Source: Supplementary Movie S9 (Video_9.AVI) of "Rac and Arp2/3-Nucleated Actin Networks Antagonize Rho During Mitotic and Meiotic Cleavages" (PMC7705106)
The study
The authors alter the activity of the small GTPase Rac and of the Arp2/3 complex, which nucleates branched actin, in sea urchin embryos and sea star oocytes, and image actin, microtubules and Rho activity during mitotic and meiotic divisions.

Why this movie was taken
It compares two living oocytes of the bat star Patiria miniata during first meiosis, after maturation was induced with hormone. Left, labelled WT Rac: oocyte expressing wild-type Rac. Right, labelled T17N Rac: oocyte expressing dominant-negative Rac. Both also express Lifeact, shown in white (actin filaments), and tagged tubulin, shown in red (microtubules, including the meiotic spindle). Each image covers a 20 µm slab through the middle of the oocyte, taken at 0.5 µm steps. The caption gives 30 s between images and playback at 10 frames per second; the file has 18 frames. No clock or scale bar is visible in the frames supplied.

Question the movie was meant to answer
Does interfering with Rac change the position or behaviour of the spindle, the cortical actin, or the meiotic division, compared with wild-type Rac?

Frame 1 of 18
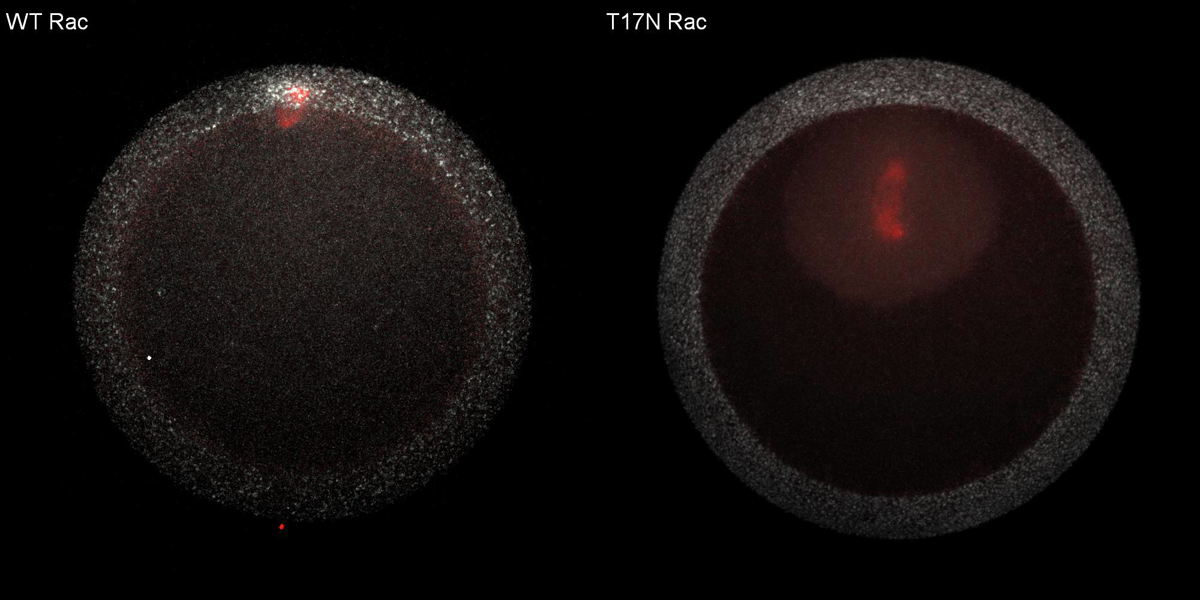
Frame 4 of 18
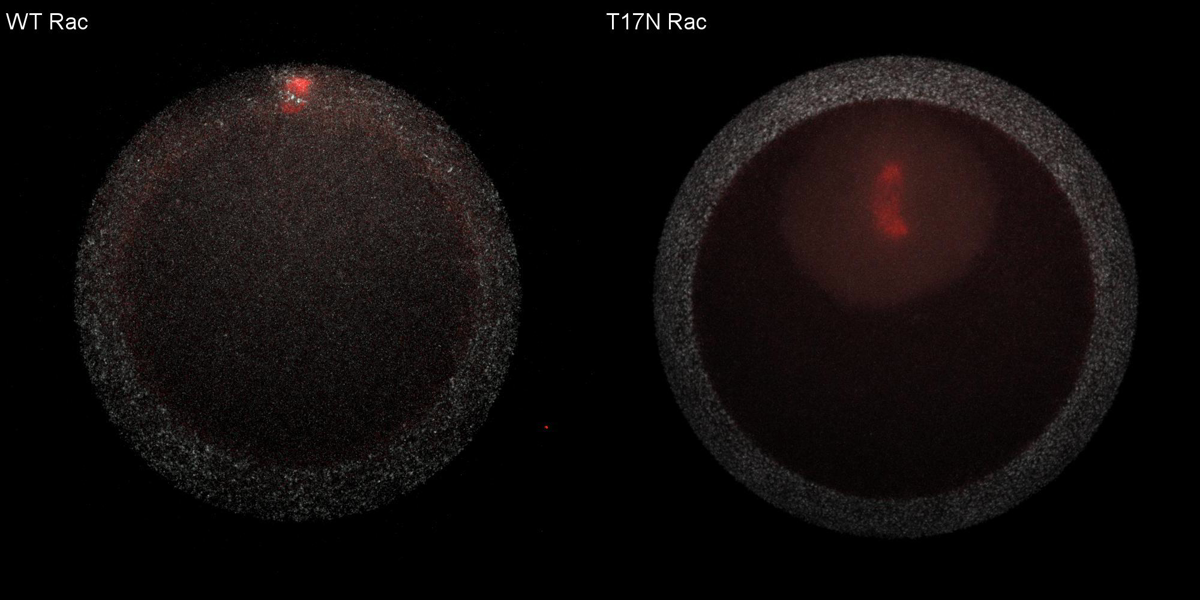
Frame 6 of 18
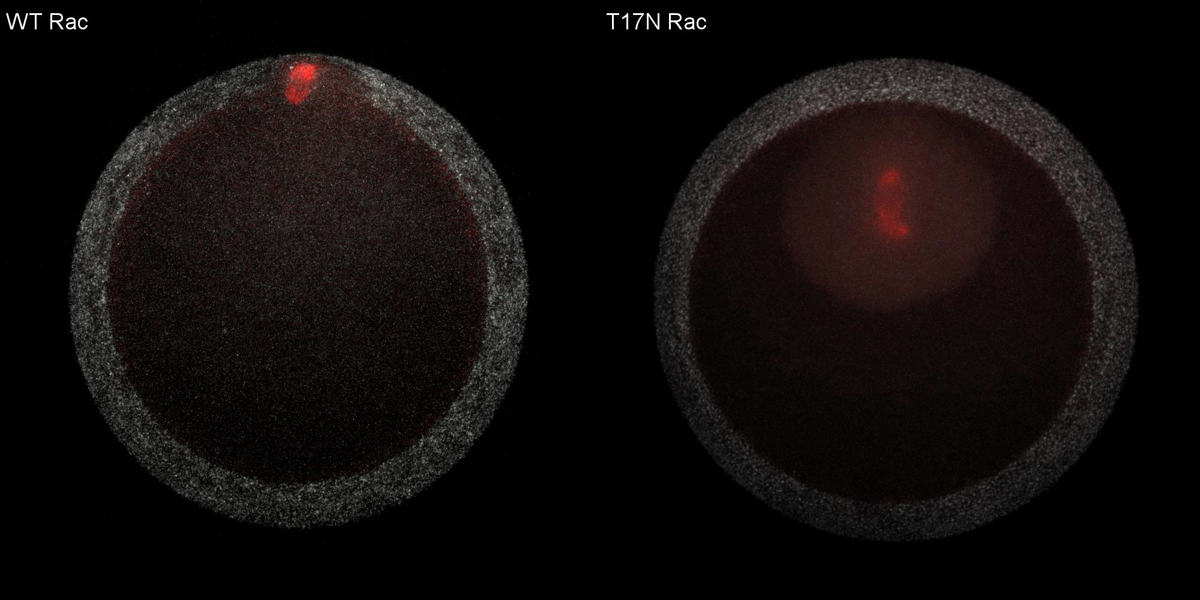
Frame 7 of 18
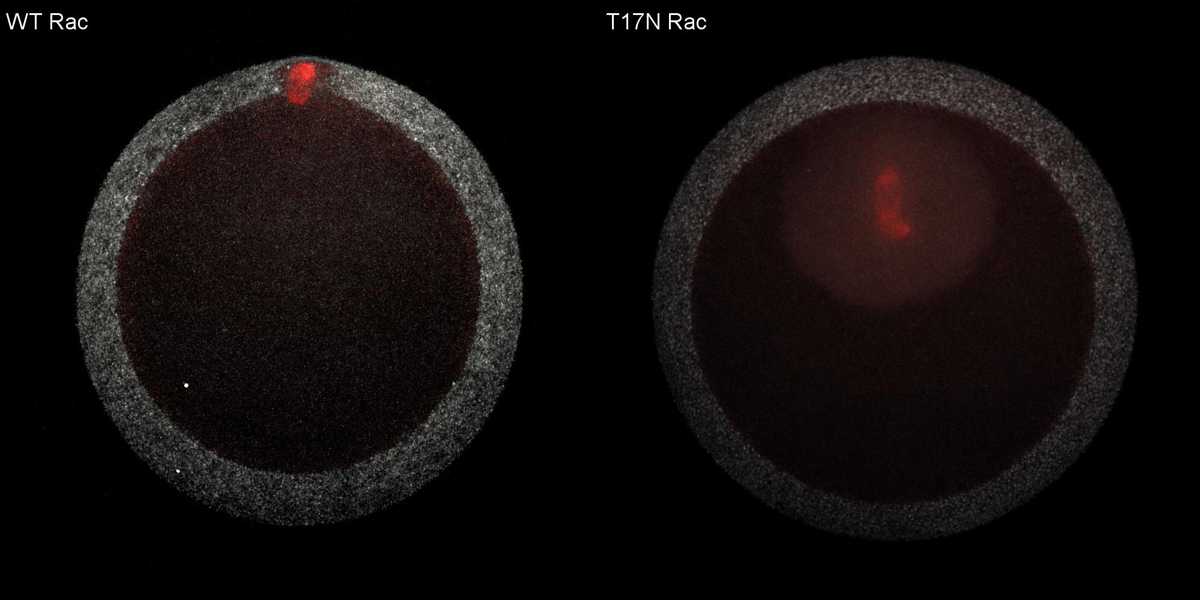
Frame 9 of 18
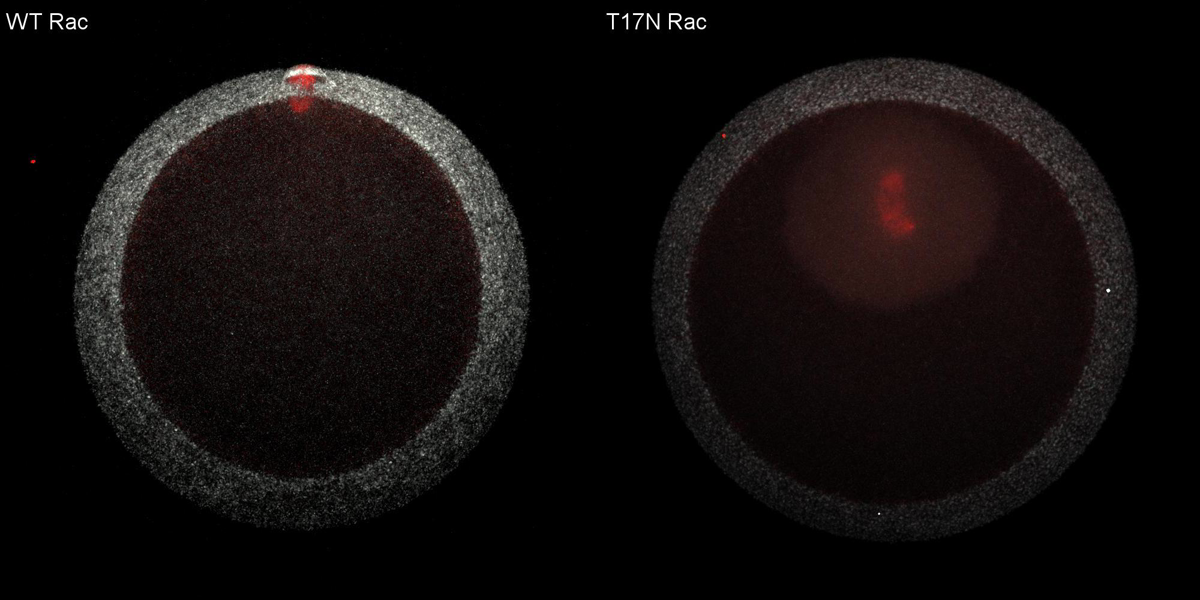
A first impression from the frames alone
Bright actin patches on the docked spindle shrink to puncta at its middle and vanish just before the cortex refills. Seen: Lifeact patches cluster around the outer spindle end (frames 1-2), shrink over the spindle (frame 3), remain as a few puncta across its middle (frame 4) and are gone at frame 5, when the whole animal cortex is also at its dimmest. Only then does fine cortical actin fill in. The T17N oocyte has no such patches at any time. Inference: this may be a Rac and Arp2/3-built docking structure that must be dismantled before anaphase, releasing actin or regulators and softening the pole for bulging. The apparent inward shift of the last puncta could mark actin at the spindle midzone or simply the last survivors of a larger patch. Different stage or focus could explain the absence in T17N.

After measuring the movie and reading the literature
Actin beside the docked egg spindle fades before bulging
In three of three control sea star eggs examined, a bright spot of actin beside the docked division spindle fades before the polar body bulges out (completely in two, partly in one), and it probably belongs to the egg surface rather than to the spindle.

What cannot be settled comes first. No z-stack, chromosome marker, anaphase marker or usable Arp2/3 movie is available, so neither cause nor role of the patch can be tested.

What is seen: when the sea star spindle sits docked at the animal cortex in first meiosis, a bright Lifeact patch lies over or beside it and then fades before the pole bulges. This holds in 3 of 3 control oocytes (S9 WT Rac, S5, S8-DMSO), completely in two and partly in S8. In S9 local peak intensity falls 222 to 80 over frames 1-5, in S5 251 to 117 over three frames, in S8 199 to 144. In S9 the flanking cortex also dims (65 to 38) while vegetal actin is already rising, and then refills as the contraction wave arrives.

Several parts of the first account do not generalise. The patch outlasting its surroundings is clear only in S9. The inward shift of puncta (0.20 to 0.56 of spindle length) is only in S9; S8 moves little and in S5 the patch stays 16-17 px from the spindle. The global dip is nearly absent in S8. I therefore withdraw centre-out clearing as a general reading.

Is the patch on the spindle? Probably not. In S9 frames 1-2, 51% and 35% of spindle area lies below the projected cortical band but at most 1.5% of puncta do; in S8, 49-60% against at most 1.6%. In S5 only 5-7% of bright pixels lie within the spindle. Against this, the test has no power in S9 frames 3-4, where the mid-spindle puncta are seen, so a small spindle pool at that moment stays possible.

A Rac/Arp2/3 docking structure is not supported. ArpC1 panels show no visible focus at the docked spindle until the cap protrudes. One T17N oocyte lacks the patch, but its spindle lies far from the cortex, so absence may simply follow from failed docking. S8 goes on to protrude although its patch only partly fades.

Fig 4A and 4D show the patch and its fading without comment; Figs 5, 6, S1 and S2 do not show it. The nearest paper opened, PMC3832532, already reports that starfish actin falls at the animal pole before the bulge, after vegetal accumulation, and also that actin rises near the animal pole beforehand. What remains new is small: a discrete spindle-side patch in three oocytes. Z-resolved actin with ArpC1 and chromosomes, and acute Arp2/3 inhibition after docking, would decide its origin.

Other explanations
1) Rac/Arp2/3-built docking structure dismantled before anaphase (first reader), about 10%. For: patch in 3 of 3 docked controls, absent in 1 T17N and early in 1 CK-666 oocyte; the paper reports undocked spindles in 10 of 12 T17N. Against: published ArpC1 panels show no visible focus at the docked spindle at 91:30 and 93:30, only on the cap at 95:30; the T17N spindle is far from the cortex, so absence may follow from failed docking; S8-DMSO goes on to protrude although its patch only partly fades, which weakens the need for dismantling.
2) Actin inside the spindle (chromosomes or midzone), about 12%. For: S9 puncta at 0.56 of spindle length in frame 4, where the depth test is uninformative. In the paper, Rho biosensor foci occur at anaphase midzones (Fig 5D), but after failed cytokinesis in Q61L Rac cells. Against: depth test in S9 frames 1-2 and S8 frames 1-5; patch beside the spindle in S5; chromosome actin patches in this species end about 8 min after nuclear breakdown.
3) Focus, drift, bleaching, display scaling, about 3%. Against: constant spindle length, fall then rise, fading also in S5 and S8.
4) Stage mismatch as the reason T17N lacks the patch: not excluded. Hormone times match (79:00 and 78:00) but no cell-cycle marker is present.

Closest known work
Nearest: PMC3832532 (opened; Asterina pectinifera). Citing Hamaguchi et al. 2007 (not available to me), it says actin accumulates vegetally first, then near the animal pole, and decreases at the top of the animal pole before the bulge while increasing at its base; tension falls there too. Same: pole actin loss before bulging, vegetal-first rise. Differs: no discrete spindle-side patch in the passages read. It also reports actin increased near the animal pole before bulging, which may be a related enrichment and reduces novelty. Left as new: only the discrete patch beside the docked spindle and its fading, in 3 Patiria oocytes.
PMC5636809 (opened): Cdk1-gradient-guided vegetal-to-animal contraction wave; no patch in passages read.
PMC6080919 (opened; Patiria): Arp2/3 actin patches on chromosomes disassemble about 8 min after nuclear breakdown; different stage.
PMC9206115 (opened): the Rho GAP RGA-3/4 on the cortex before meiosis I and in the furrow; no such patch in passages read.
PMC6168559 (not opened, abstract): mouse formin actin build-up after Cdk1 inactivation.

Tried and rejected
Centre-out clearing as a general rule: came out against in S5 and S8, dropped. Patch outlasting the cortex as a general rule: 1 of 3 by ratio, dropped. Depth test without a null was weak; rerun with spindle area as null, which showed it is informative in S9 frames 1-2 and 5 and S8, not S9 frames 3-4 (frame 5 has almost no puncta). Automatic spindle mask in a check broke up under overlying actin; replaced by a fixed disc. CK-666: spindle end-on and tracking drifted, not used as evidence of dependence. S7 file duplicates S6, so ArpC1 only from Fig 4A.

